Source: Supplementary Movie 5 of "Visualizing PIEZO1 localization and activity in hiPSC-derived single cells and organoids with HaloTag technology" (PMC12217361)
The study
The authors used CRISPR to fuse a HaloTag to both copies of endogenous PIEZO1, a mechanically activated ion channel, in human induced pluripotent stem cells (WTC-11). They differentiate these cells into several cell types and label the channel with fluorescent HaloTag ligands to image where it is and what it does.

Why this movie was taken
It illustrates the tracking method in a live endothelial cell derived from the PIEZO1-HaloTag line; no drug or stimulus is mentioned. Single panel, TIRF microscopy (fluorescence near the coverslip), 10 frames per second for about 10 s, clock at top left. Greyscale spots are labelled PIEZO1-HaloTag puncta; the dye is probably the calcium-insensitive JF646 ligand, but the movie legend does not name it. Coloured dots and lines are software overlays: localized punctum positions and their linked trajectories. Colours appear only to distinguish tracks. The scale bar is printed "2 nm"; from the camera pixel size this is almost certainly 2 µm.

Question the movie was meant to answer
How do individual PIEZO1 puncta behave in the cell over this time?

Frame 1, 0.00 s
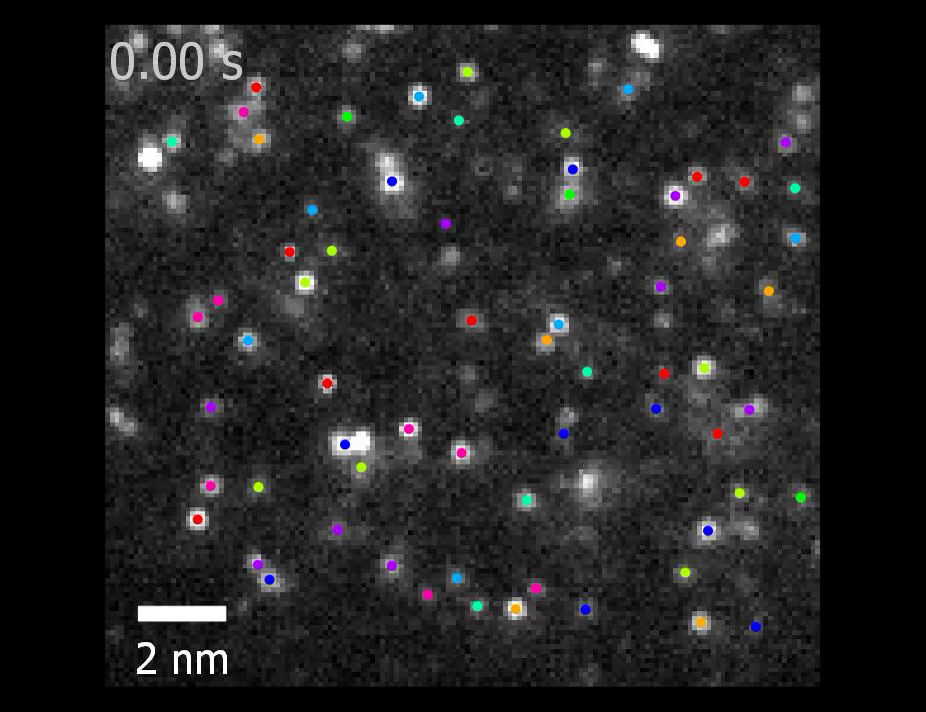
This is a small patch of the adherent surface of a living endothelial cell, the cell type that lines blood vessels and senses flow and stretch. PIEZO1 is a trimeric channel whose curved blades bend the surrounding membrane. From other work, rising membrane tension flattens this dome and opens a cation pore, letting in calcium. Where channels sit and how freely they move could therefore affect which local forces they meet. Because both endogenous PIEZO1 copies carry HaloTag, every subunit should be taggable and channel abundance should stay near native. The dye, probably JF646, would report position, not opening.

At the start, PIEZO1 is scattered across the basal membrane as many separate puncta, sparse enough for dozens to be localized individually, with no single large patch or obvious alignment. Most are compact and near the resolution limit, so each could be one trimer or a few channels close together. Their brightness varies widely, which may reflect channel number, labelling or depth in the TIRF field. A few broader, hazier or very bright signals, some left untracked, may be clusters, vesicles near the membrane or autofluorescence. No trajectories exist yet, so this frame cannot separate mobile from confined channels; the next ten seconds, without added stimulus, will test that.

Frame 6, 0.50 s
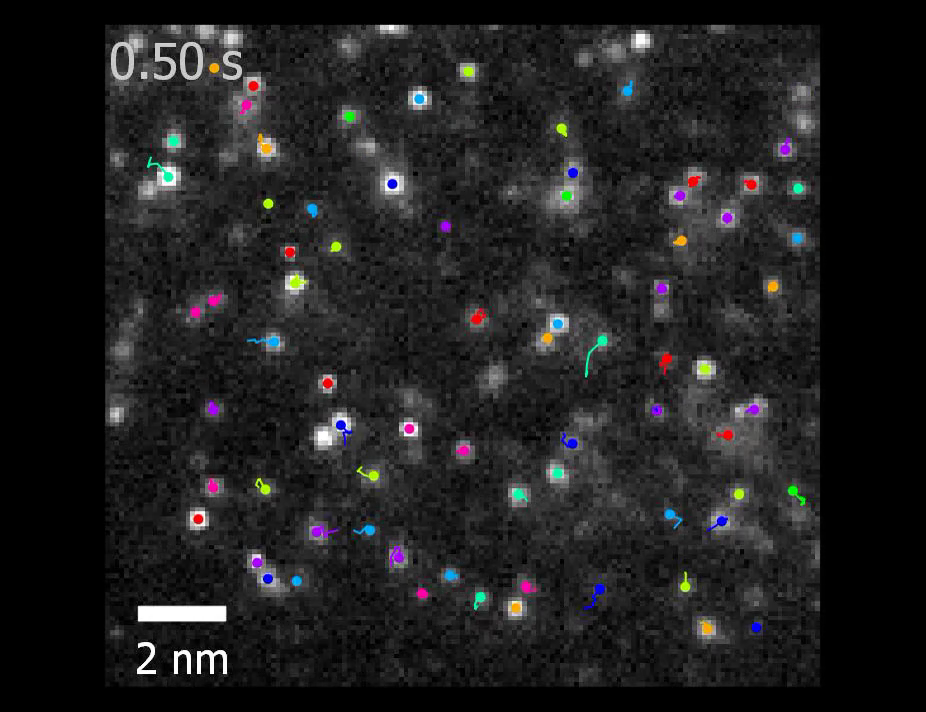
PIEZO1 puncta already behave differently from one another within half a second: some barely move while others travel through or along the basal membrane. Several compact puncta stay within roughly a tenth of a micrometre, close to localization error, whereas one dim punctum near the centre shifts about 0.8 µm and another to its left about 0.6 µm (taking the bar as 2 µm). Headings differ, and near neighbours can be still and moving, so whole-cell drift or stage movement cannot explain this. Mobile channels are probably diffusing laterally, while still ones may be held by cytoskeleton, adhesions or crowding; the tracks are too short to tell.

Brightness does not predict mobility: a very bright punctum near the cell patch's upper left moves about 0.6 µm, making fixed autofluorescence unlikely there; it may be a cluster or vesicle. Two bright puncta overlap and then separate, so their identities are uncertain.

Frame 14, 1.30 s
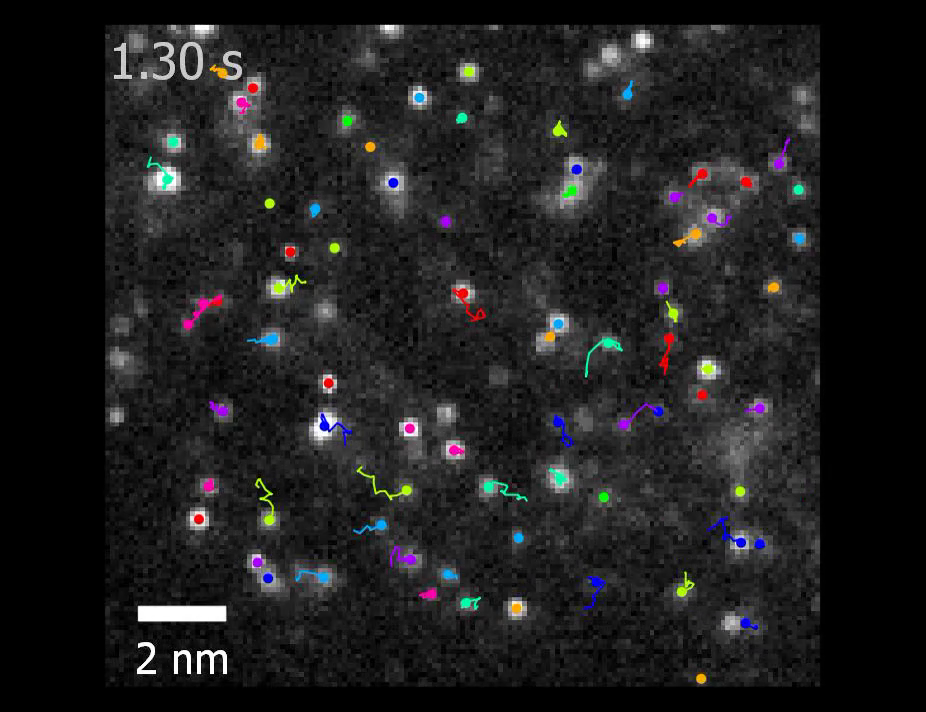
The mix of mobile and nearly immobile PIEZO1 persists, and some puncta now change behaviour. Several compact ones remain within about 0.1 µm for the full 1.3 s, which strengthens the case for local restraint. Others wander with turns: one left of centre is now about 1.2 µm from its start. The fast dim punctum near the centre slows and turns back about 0.3 µm, arguing against sustained motor-driven transport and favouring diffusion.

Conversely, the very bright upper-left punctum and another lower on the left, both displaced about 0.6 µm earlier, now hardly advance. Channels may be entering temporary traps such as cytoskeletal corrals or adhesion-rich membrane, though a chance pause is possible.

The bright pair that had separated converges again into one unresolved signal, showing proximity, not binding. Some tracks end and others begin, and two crossing lower-left tracks may have exchanged identities, so lost tracks need not mean endocytosis.

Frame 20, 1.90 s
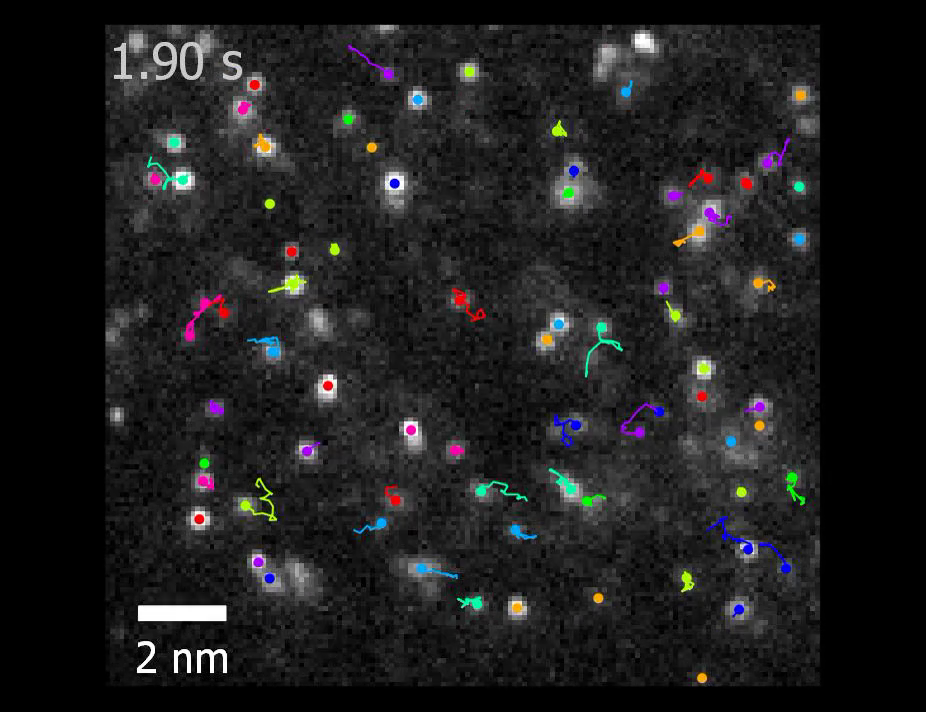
PIEZO1 puncta keep mixing and separating within the membrane, and one encounter is now clear. The bright pair left of centre separates again: the brighter member moves about 0.9 µm in roughly 0.4 s until it can no longer be resolved from a nearly stationary punctum, where the combined signal stays bright to 1.90 s. The dimmer member is left behind and moves away under a new track. The mobile channel or cluster may have been captured at a site that also holds its neighbour, but overlap lasting a few frames does not show binding.

The very bright upper-left punctum resolves into two spots about 0.6 µm apart, so its earlier pause may partly reflect two overlapping puncta rather than a trap. The other paused one lower on the left moves about 0.3 µm sideways, consistent with transient confinement.

Several compact puncta remain within about 0.1 µm for the full 1.9 s, strengthening the case for a persistently restrained population.

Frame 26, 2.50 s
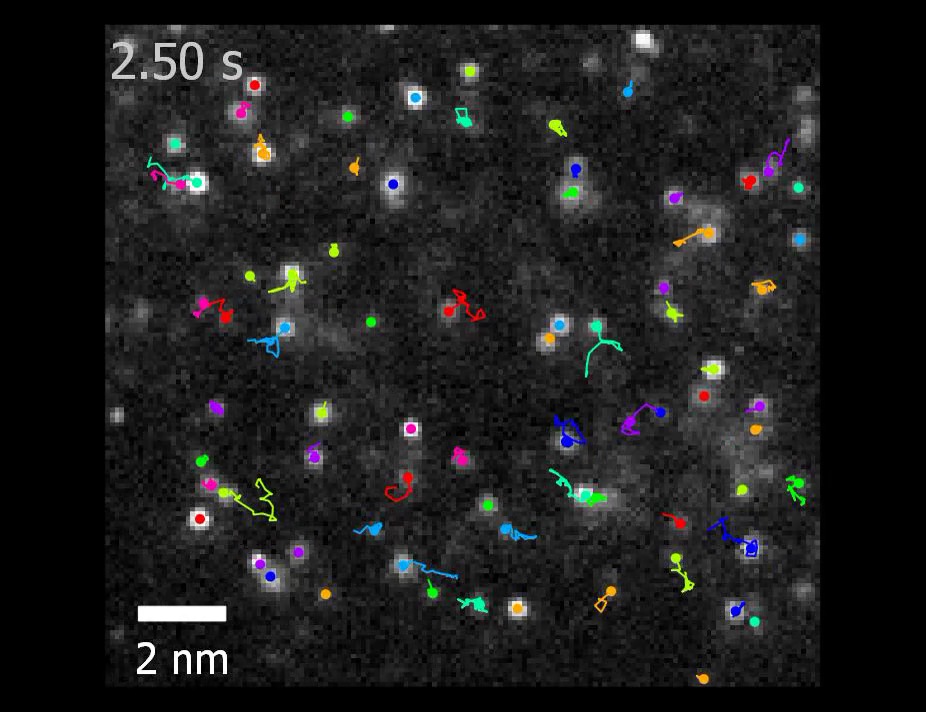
A PIEZO1 encounter left of centre ends as abruptly as it began. The joint signal, formed when a bright mobile punctum reached a still one near 1.8 s, stays within about 0.1 µm until 2.30 s and is at times nearly twice as bright as the still punctum was alone. It then elongates, is localized as two points, and by 2.50 s the shared site is nearly empty while a dimmer punctum lies about 0.7 µm away. The visitor probably left after about 0.6 s, while the resident bleached, blinked or left the TIRF field. Alternatively, both left together, smeared during an exposure, and part of the signal moved away from the coverslip. Either way, the hold on the visitor was brief and reversible.

Trapping and wandering coexist elsewhere: a punctum to its upper left makes a step of roughly 0.6 µm, mostly after 2.20 s, while several bright ones remain within about 0.1 µm for 2.5 s. The two upper-left puncta move closer again, from about 0.6 to 0.4 µm, beside an unmoving neighbour, so drift cannot explain it. Their repeated proximity could reflect a shared membrane compartment or chance.

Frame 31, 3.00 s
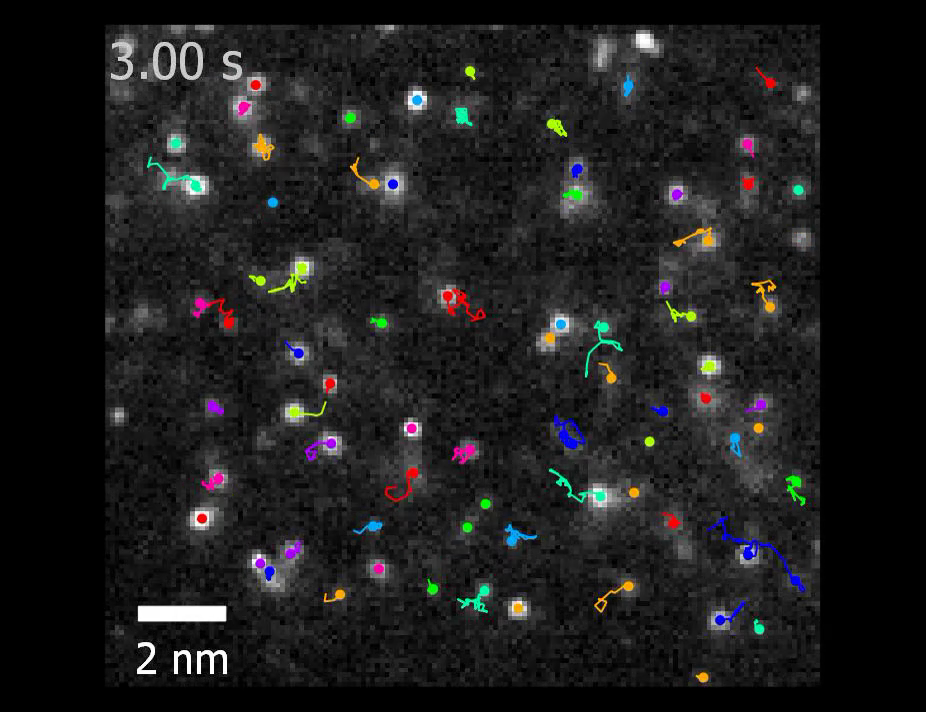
The endothelial cell keeps PIEZO1 in exchange between restraint and movement, and the encounter left of centre now reads as a visitor leaving a resident. A compact punctum reappears at the vacated site from 2.60 s and stays put to 3.00 s, while the departed punctum moves steadily another 0.6 µm, to about 1 µm away. Return to the same place favours two separable puncta, one of them locally anchored, over departure of one whole cluster. The returning resident has only about 60% of its brightness before the encounter, so blinking with loss of a label by bleaching fits the one-frame gap, though a brief axial excursion remains possible.

Restraint also varies within single paths. A well-travelled punctum below and left of centre barely moves until 2.80 s, then shifts about 0.6 µm, passing through a blurred, untracked frame before getting a new track, so that track end was not endocytosis. Another dim punctum moves about 0.6 µm and stops roughly 0.4 µm short of a bright, immobile one, showing that closeness does not guarantee capture. Several bright puncta remain within about 0.1 µm after 3 s, so cytoskeletal or adhesion anchoring stays plausible but untested.

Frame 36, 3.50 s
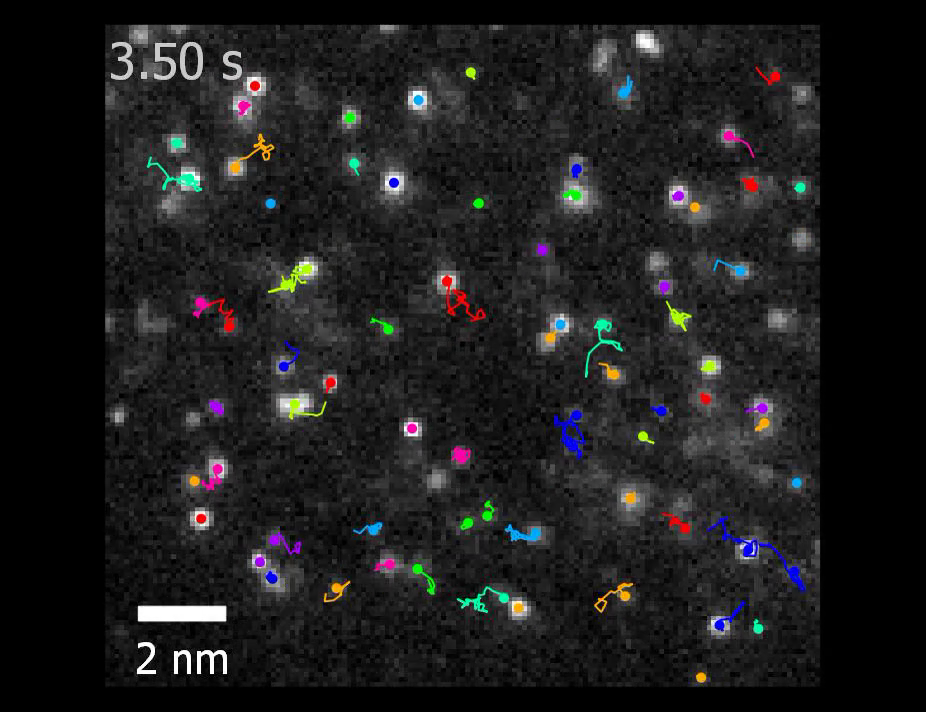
PIEZO1 puncta continue to pass between restraint and movement, and two encounters now end differently. The bright punctum released left of centre is approached by another mobile one: their separation falls from about 1.1 to 0.5 µm by 3.40 s, then they form one elongated, bright signal. The pair may share a membrane compartment, but the overlap is too recent to call capture. By contrast, the dim punctum that stopped short of an immobile neighbour loses its track after 3.10 s. The neighbour's signal broadens briefly, then a dim spot reappears about 0.8 µm away on the same side, probably the same channel after a brief encounter.

An upper-left punctum that had wandered within a small area for 3 s moves about 0.8 µm, as if escaping a cytoskeletal corral. Below and right of centre, a long-travelling bright punctum's track ends as a bright spot takes over a neighbouring site, suggesting movement and identity exchange, not internalization. Several bright puncta remain restrained.

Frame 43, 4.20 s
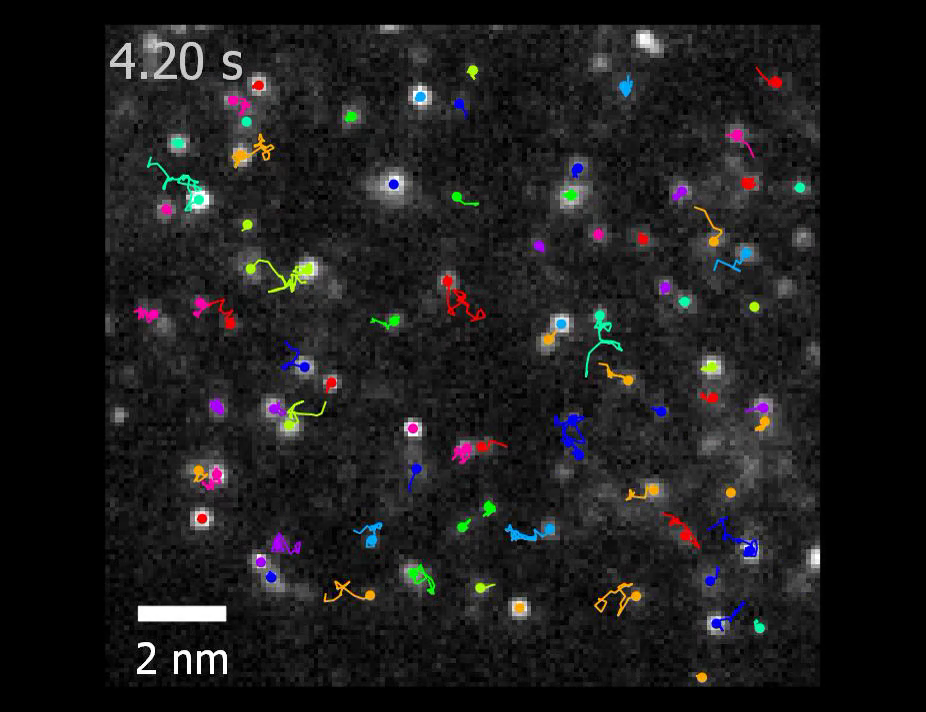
PIEZO1 puncta keep meeting and parting, and the latest encounter looks like neighbours roaming together rather than merging. The elongated signal left of centre resolves into two puncta by 3.60 s. They stay roughly 0.3–0.6 µm apart through 4.20 s while changing orientation, so a shared membrane compartment is more plausible than docking at one site, though chance or swapped identities remain possible.

Elsewhere, a dim punctum in the upper left closes from about 1 to 0.6 µm of a bright, immobile one. By 4.20 s its track is gone and the immobile signal is broader on that side, suggesting overlap rather than loss. Restraint also ends: a broad punctum below and right of centre, nearly still until 3.50 s, shifts about 0.5 µm and dims, perhaps by losing some signal or leaving the focal plane.

Several compact puncta still remain within about 0.1 µm after 4.2 s, so anchoring persists alongside these short-lived contacts.

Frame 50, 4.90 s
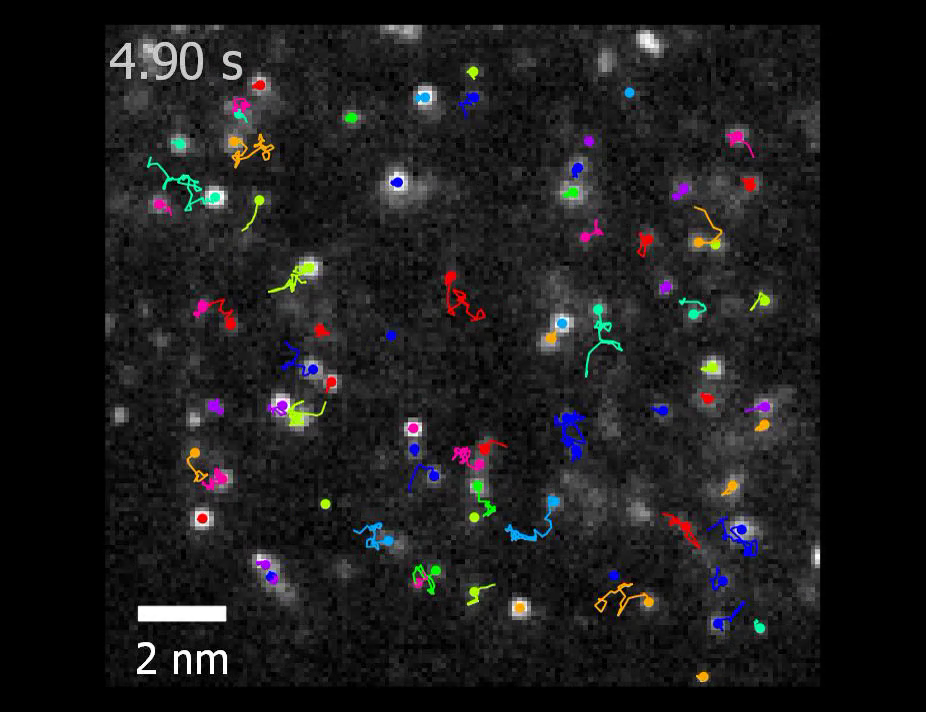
PIEZO1 puncta keep exploring the membrane without collecting into a large patch, and recent partnerships stretch or loosen. The pair left of centre opens from about 0.6 to nearly 0.8 µm by 4.50 s, then closes to about 0.4 µm by 4.90 s around a nearly fixed midpoint; this still allows a shared compartment but argues against a rigid link. The very bright upper-left punctum instead moves about 0.4 µm away from its dimmer neighbour, widening their gap from roughly 0.8 to 1.3 µm, so proximity there did not mean lasting attachment.

A new approach occurs just below centre: one punctum moves about 0.6 µm, then another leaves a small area it had been retracing, and their separation falls from about 1.5 to 0.5 µm. Independent diffusion with a brief escape from confinement could explain this; it does not require attraction.

Several bright puncta still hold their places to within about 0.1 µm relative to one another, though together they have crept about 0.1 µm in one direction, probably by stage drift. Below and right of centre, a track ends after 4.40 s but a hazy, untracked signal persists about 0.6 µm away, so blurring or defocus is a likelier reason than internalization.

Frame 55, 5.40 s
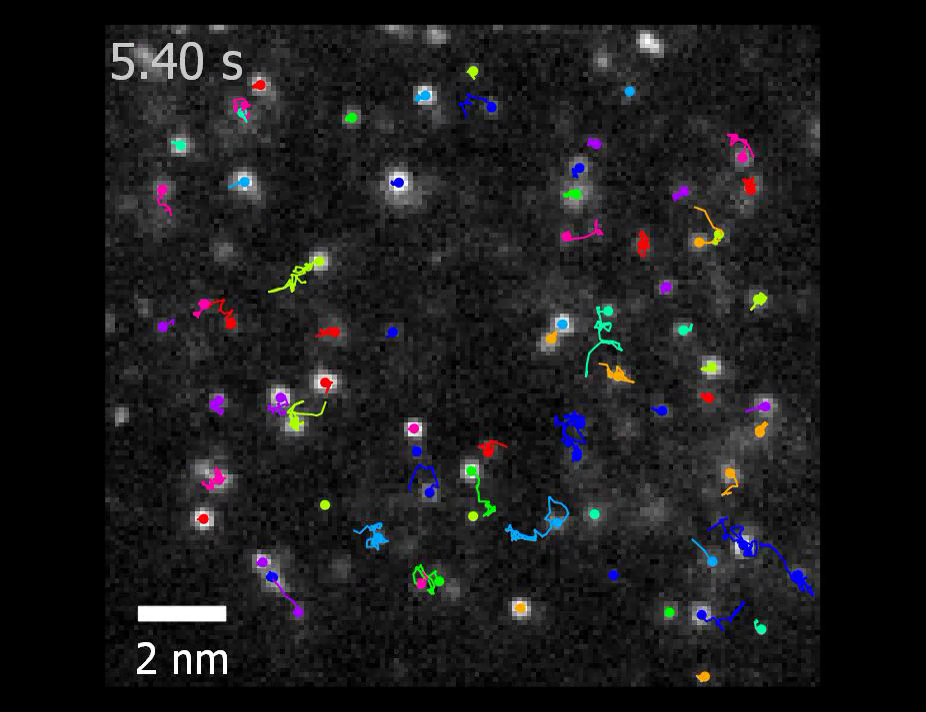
PIEZO1 puncta continue to join and leave local sites, and one composite signal now loses a member. From the elongated signal at the lower left, a dim punctum separates and travels about 0.9 µm, mostly by 5.20 s, while two brighter ones stay nearly still. This is probably release from a shared site, since only one member leaves.

Left of centre, two puncta about 0.5 µm apart become one brighter, unresolved signal from 5.30 s, too recent to call binding. The neighbouring pair blurs together at 5.10 s, opens to nearly 0.9 µm at 5.30 s and closes to roughly 0.65 µm: repeated proximity still fits a shared compartment, but not firm attachment.

The very bright upper-left punctum moves another 0.75 µm away from its former dim neighbour, widening their gap to about 1.8 µm; its new track marks relinking, not a new arrival. At the lower right, a dim punctum's earlier path, last shown at 3.90 s, resumes at nearly the same place, so this punctum probably lingered there, dim or poorly detected, rather than making a sudden jump. Several bright puncta stay restrained.

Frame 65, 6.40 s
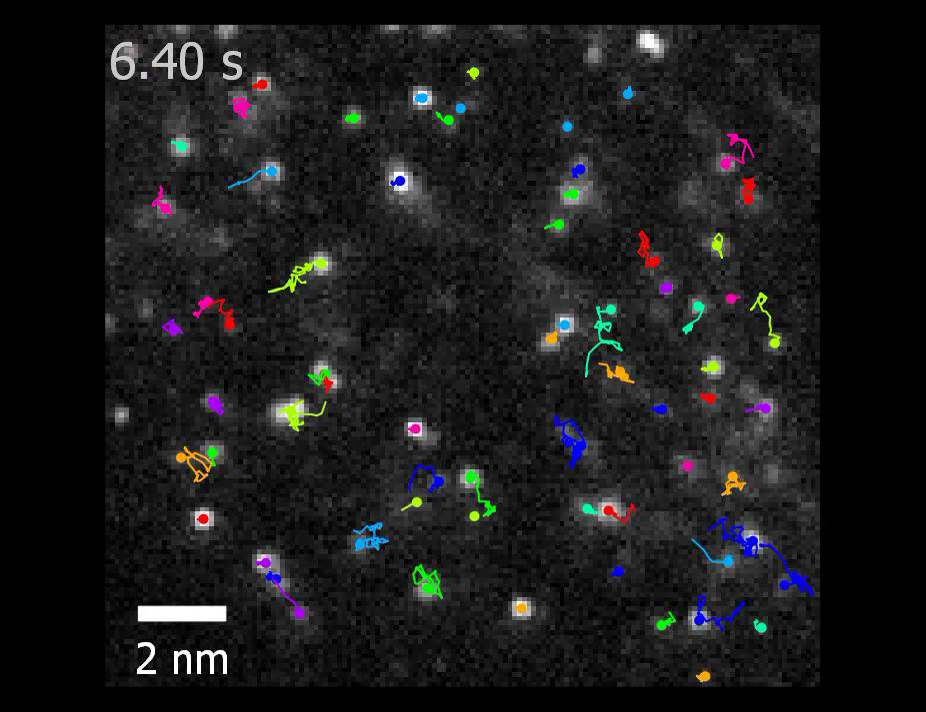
PIEZO1 signal is probably moving in depth as well as sideways. Below and right of centre, a hazy signal sharpens into a bright punctum by 6.10 s, closes from about 0.9 µm to about 0.4–0.5 µm from a dim neighbour, then lingers beside it through 6.40 s. A vesicle or cluster settling near the membrane could do this, as could hazy puncta converging; this supports defocus over internalization for the earlier lost track.

Contacts remain reversible. Left of centre, the unresolved signal from 5.30 s resolves again, reaching about 0.5 µm separation before closing, so it was not stable merging. The neighbouring pair overlaps brightly by 5.60 s, then elongates, still fitting a shared compartment.

The bright upper-left traveller advances about 0.65 µm by 5.70 s, then halts for 0.7 s. Toward the right, one previously confined punctum escapes about 1 µm while another moves 0.6 µm the opposite way, consistent with independent diffusion between traps. Several bright puncta remain restrained.

